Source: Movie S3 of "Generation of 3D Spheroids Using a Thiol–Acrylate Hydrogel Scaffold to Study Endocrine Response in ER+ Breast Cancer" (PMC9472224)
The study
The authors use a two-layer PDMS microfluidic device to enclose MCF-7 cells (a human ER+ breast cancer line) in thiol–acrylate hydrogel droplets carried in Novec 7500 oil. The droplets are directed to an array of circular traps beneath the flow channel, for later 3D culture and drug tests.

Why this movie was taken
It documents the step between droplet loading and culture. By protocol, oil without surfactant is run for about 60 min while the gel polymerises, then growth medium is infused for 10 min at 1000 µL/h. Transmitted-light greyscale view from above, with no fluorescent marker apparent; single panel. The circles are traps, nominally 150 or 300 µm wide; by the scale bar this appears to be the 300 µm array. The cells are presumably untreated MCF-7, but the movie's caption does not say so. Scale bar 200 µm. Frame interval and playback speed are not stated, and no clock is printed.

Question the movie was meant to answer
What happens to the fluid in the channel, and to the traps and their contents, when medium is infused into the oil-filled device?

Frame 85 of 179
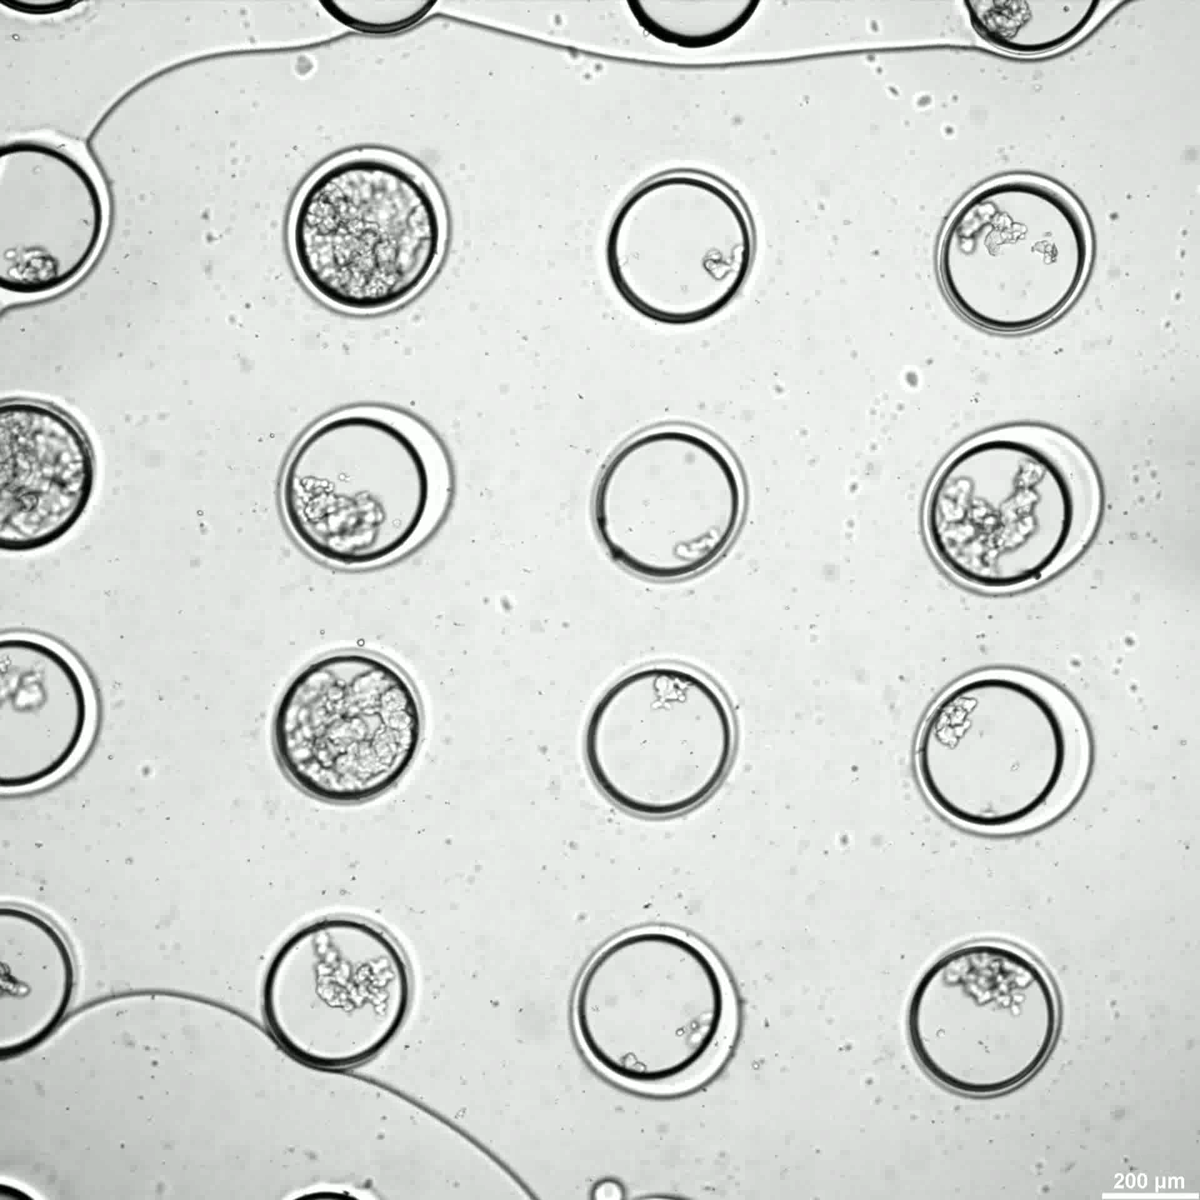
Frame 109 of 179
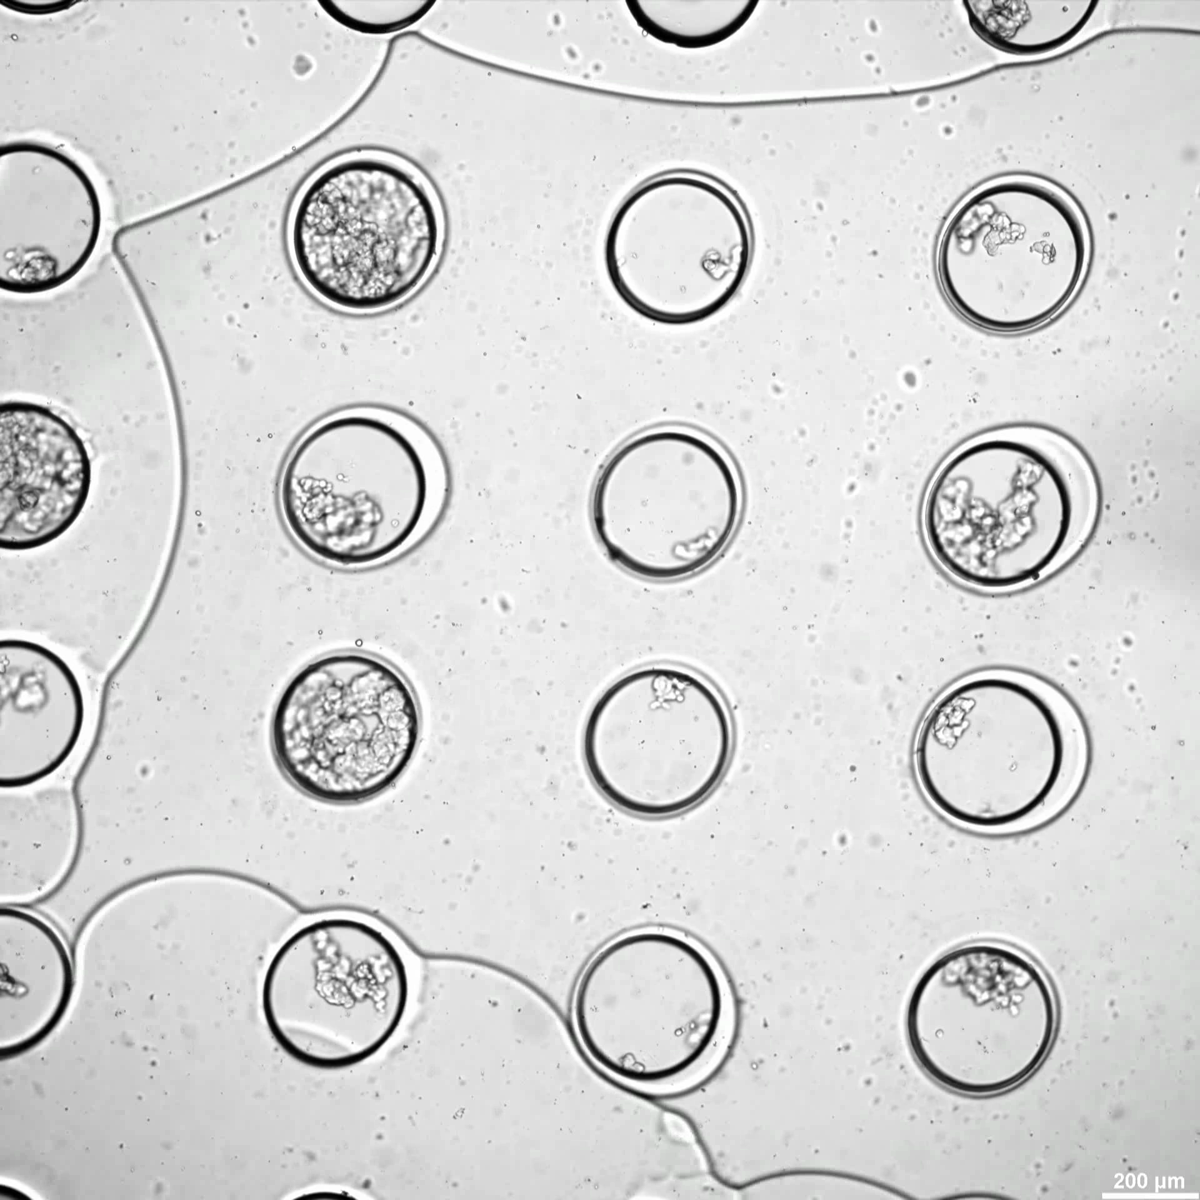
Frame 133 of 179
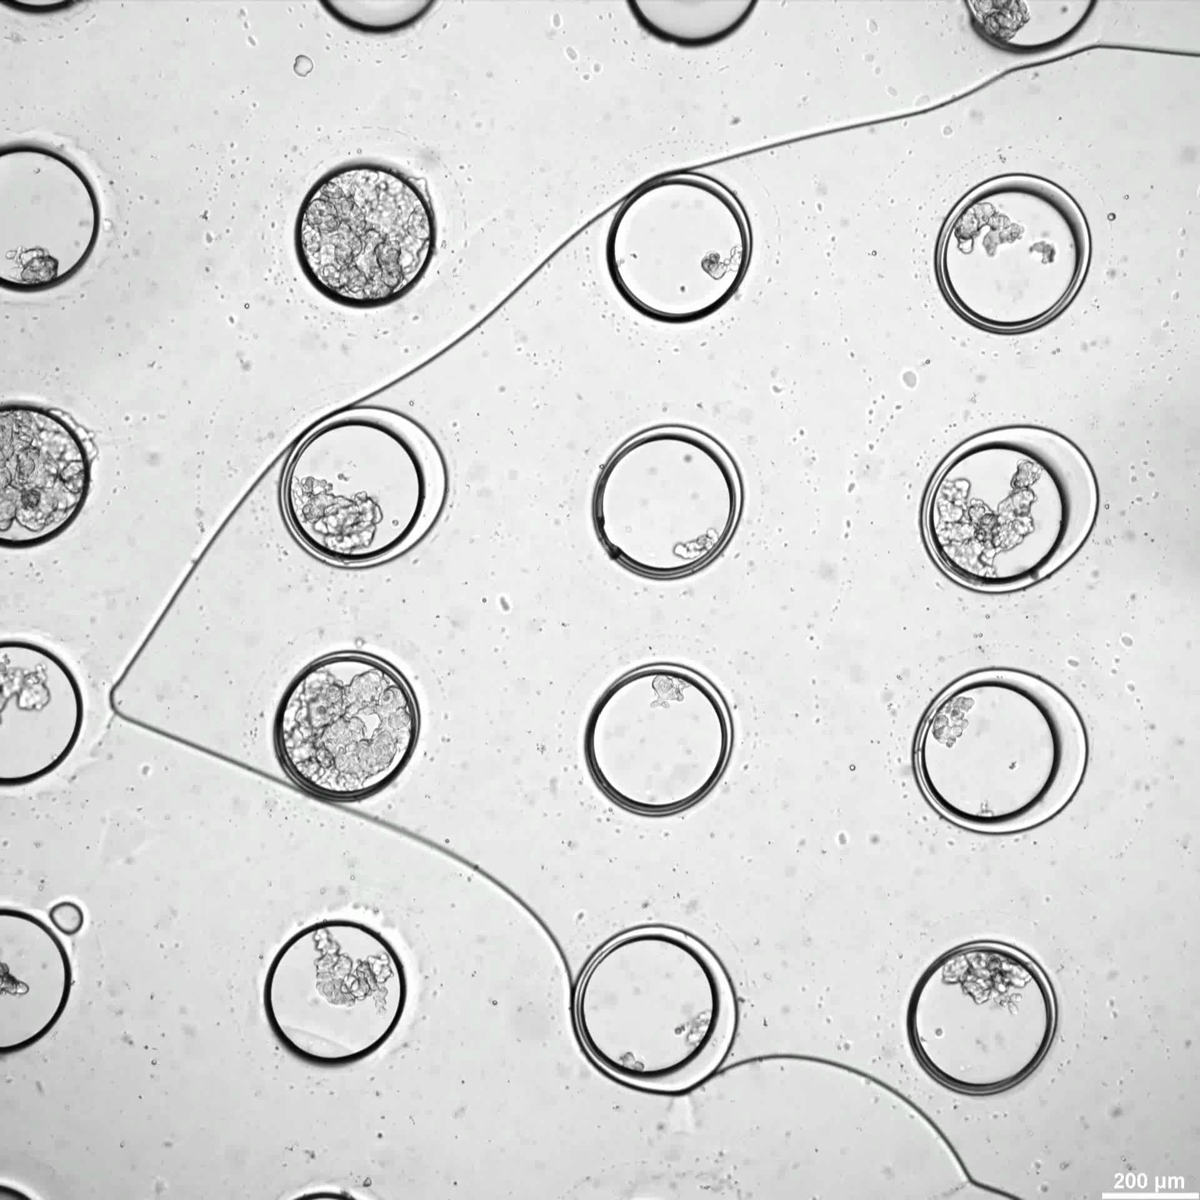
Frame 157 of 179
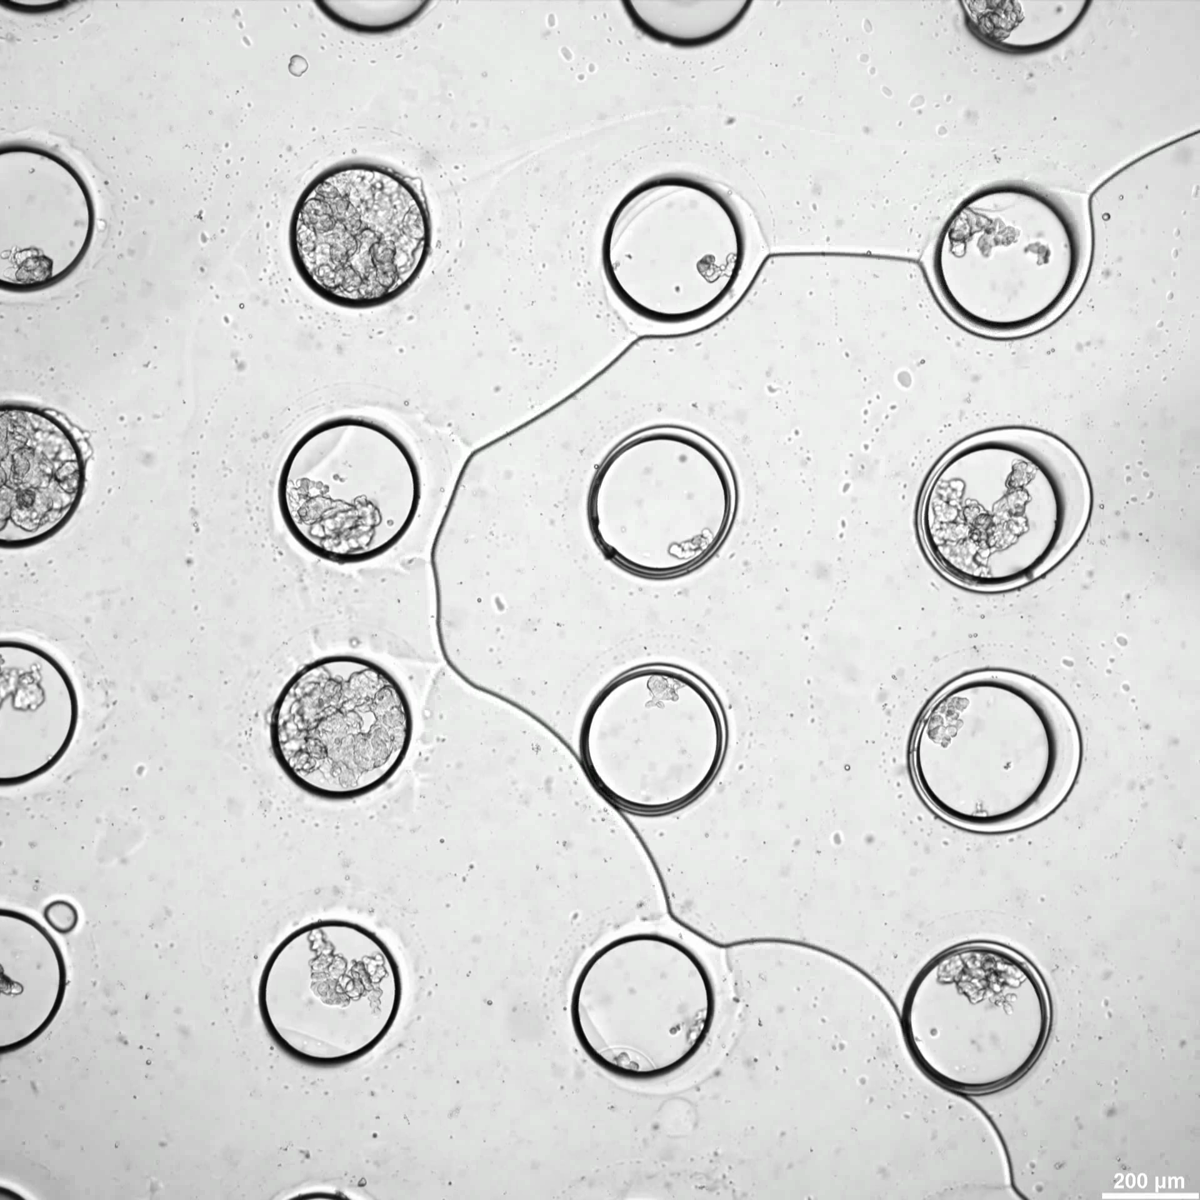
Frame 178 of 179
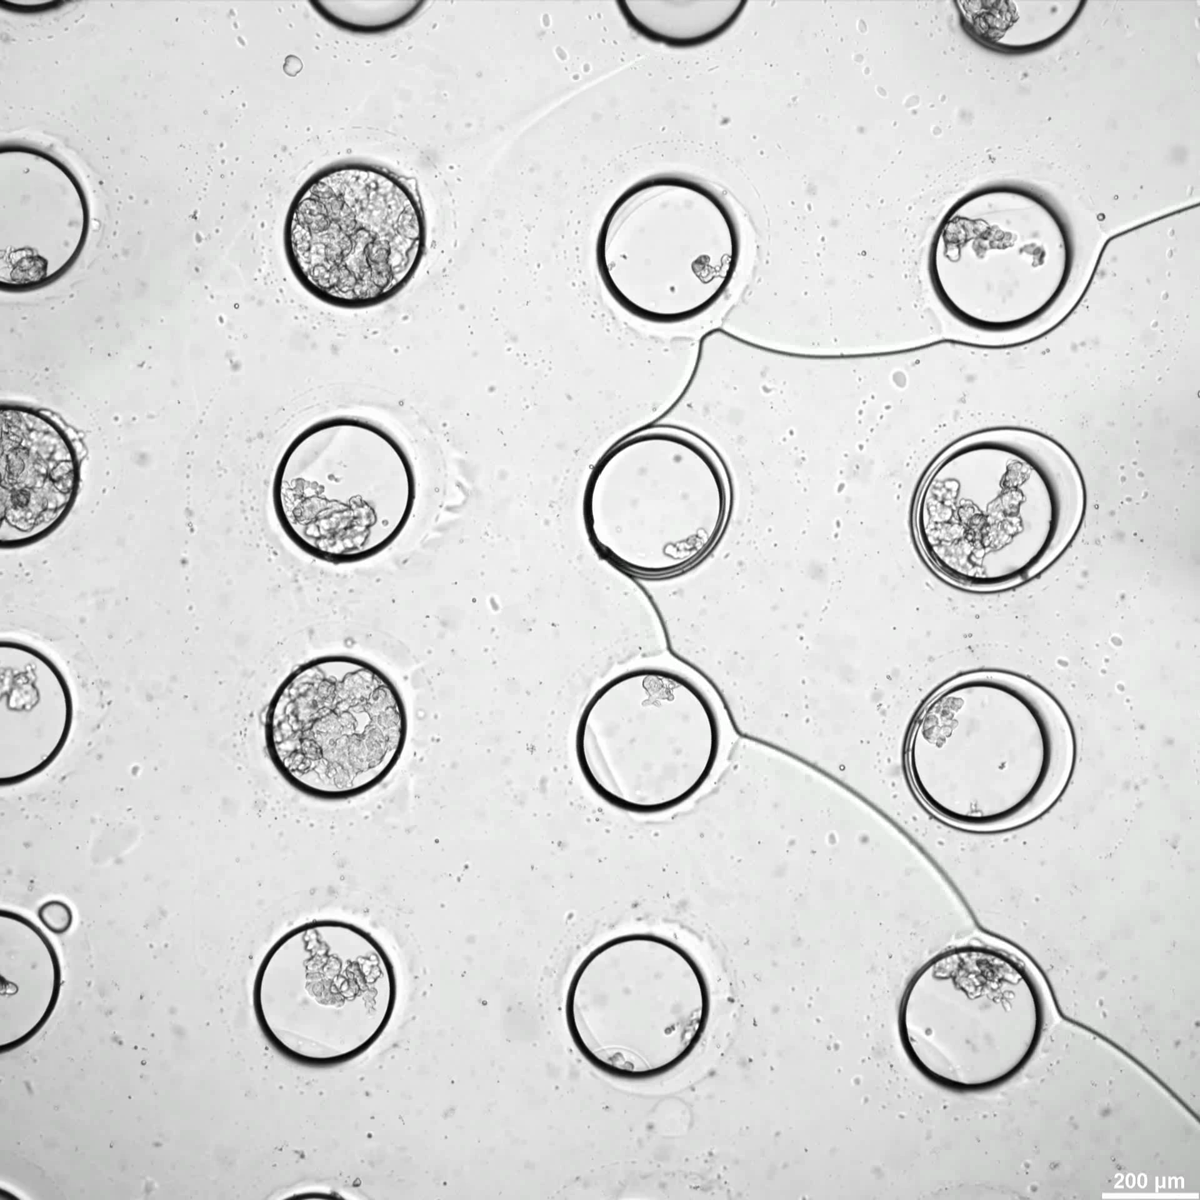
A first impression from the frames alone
The front rests against gel droplets for many frames before engulfing them, so contact and exchange look like separate steps. Seen: the front lies tangent to a droplet or wraps its trailing side while the droplet keeps its own outline, giving a double rim. In a later sampled frame it has jumped to the leading side and the swept outline is gone. This recurs in several droplets, and frames 34–41 show a shorter case. Established: two aqueous phases in fluorinated oil merge only after the thin oil film between them drains or ruptures, and residual surfactant slows this. Inference: film drainage or an interfacial skin may set when a gel meets medium, so cells could stay sealed by oil after medium seems to have arrived. The notes treat capture mostly as a pinning event and do not separate out this delay.

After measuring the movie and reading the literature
Medium often pauses against gel droplets before engulfing them
When culture medium pushes oil out of the chip, its edge waited against five of eight gel droplets for 10 to 31 frames before jumping around them, and took the other three almost at once; why it waits was not tested.

What cannot be said comes first. The movie has no dye, clock or focal stack, so it cannot show when medium enters a gel, whether an oil film exists, or how long the waits last. The one mechanical test available, whether the droplet edge is pushed inward, was positive in only 1 of 3 droplets where it could be measured.

Cells in this chip sit in gel droplets surrounded by fluorinated oil, which medium must displace before culture. The first reader noticed that the medium's edge seems to touch a droplet well before engulfing it. I followed nine traps. Eight were captured; in 5 of 8 the front waited 10 to 31 frames, and in 3 of 8 it passed within one or two frames or one update. The ninth was still in contact when the movie ended. About half the frames are repeats, which coarsens timing but does not create the pauses.

During the wait the front flattens along the droplet. The shared arc widens clearly in 4 of 5 waiting droplets and slightly in the fifth. In 2 of 5 the contact line lies clearly outside the trap wall; in the other three the lines merge, so pinning at the trap edge cannot be excluded there. Capture is sudden: in 3 of 3 measured droplets the dark rim disappears across one image update. One small untrapped droplet also waits. The double rim itself proves nothing, since it is present before contact.

The best explanation is that a surface barrier, probably an oil film that drains and ruptures, delays merging in the droplets that waited. This is inference. A gel skin, pinning and some overlap in height remain possible, and local pressure probably helps: two droplets were taken in the same update. Residual surfactant was not tested.

No biological consequence is shown. A rough estimate from the pump rate puts the longest wait at one or two seconds, against a 10-minute infusion.

The source paper uses the movie only to show oil replacement; its text, Figs 1, 2 and 4 and Figs S1 and S2 show no front or delay. Resting before merging is known, including fluorocarbon drops that wait seconds, and the same oil-to-medium swap around gelled droplets is published. What is left is a small new instance of familiar physics, in one movie.

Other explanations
1. Trap-edge pinning and slow capillary rearrangement without a film. For: stepwise advance; low and third-row dense captured in the same update, 133-134; in 3 of 5 waiting droplets the contact line is not resolvable from the trap wall. Against: 2 of 5 are clearly off the wall, and one untrapped droplet waits. About 20% as the main cause; likely a contributor.
2. Projection: front and droplet cap overlap at different heights, with no touch until capture. For: single top view, 100 um channel; no clear inward push in 2 of 3 measurable. Against: the front flattens along the outline in 4 of 5, and in the low droplet the wrap is seen in both focus settings. About 15% as full explanation.
3. Repeated frames. They exist, but the arc widens and the front moves elsewhere during waits. Under 3%.
4. Gel skin or poor gel wetting rather than a draining film: not separable here, about 20%. For: a ghost outline remains after capture.
5. Long sealing of cells by oil: no evidence; 8 of 9 followed droplets are captured in the movie, the ninth is censored.
These overlap and do not sum to 100%.

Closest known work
Nearest for mechanism: PMC11140758 (opened). Fluorocarbon-oil drops rest at a water-oil interface for seconds (about 3 s when charge is suppressed) before merging, by film drainage. Same: contact and merging are separate. Differs: the film there is water between oil phases, with no gel or traps.
Nearest for setting: PMC5589863 (opened). Gelled agarose droplets in anchors, surfactant washed out with pure FC-40, then oil replaced by medium (its Supplementary Movie 4 was not viewable). Passages read describe no per-droplet wait.
PMC12177710 (opened): same device, ~35 min oil flush; passages read mention no wait.
PMC5496895 (abstract only): jumps of an interface between pores.
Left as new: only that 5 of 8 trapped gel droplets in one movie waited 10-31 frames while 3 did not.

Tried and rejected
Results against or failed: inward push absent or unclear in 2 of 3 measurable droplets, and not measurable in 2 more because dark lines merge. First kymographs used wrong trap centres, redone in a check. A darkness threshold for arc width failed after refocus at 122 because the untouched rim darkened too; arcs were read from polar plots. Low-droplet rim positions before 112 and after 122 cannot be compared, as focus changed. Time scaling from hand-traced swept area at the stated pump rate gives 0.04-0.05 s per frame, so roughly 1-2 s for the longest wait; it assumes even flow over the 7 mm width and is order of magnitude only. Arcs inside traps after capture remain unidentified; a similar arc is seen at day 0 in Fig. 2A. All ten searches used; no paper found measuring this delay in gel trap arrays.

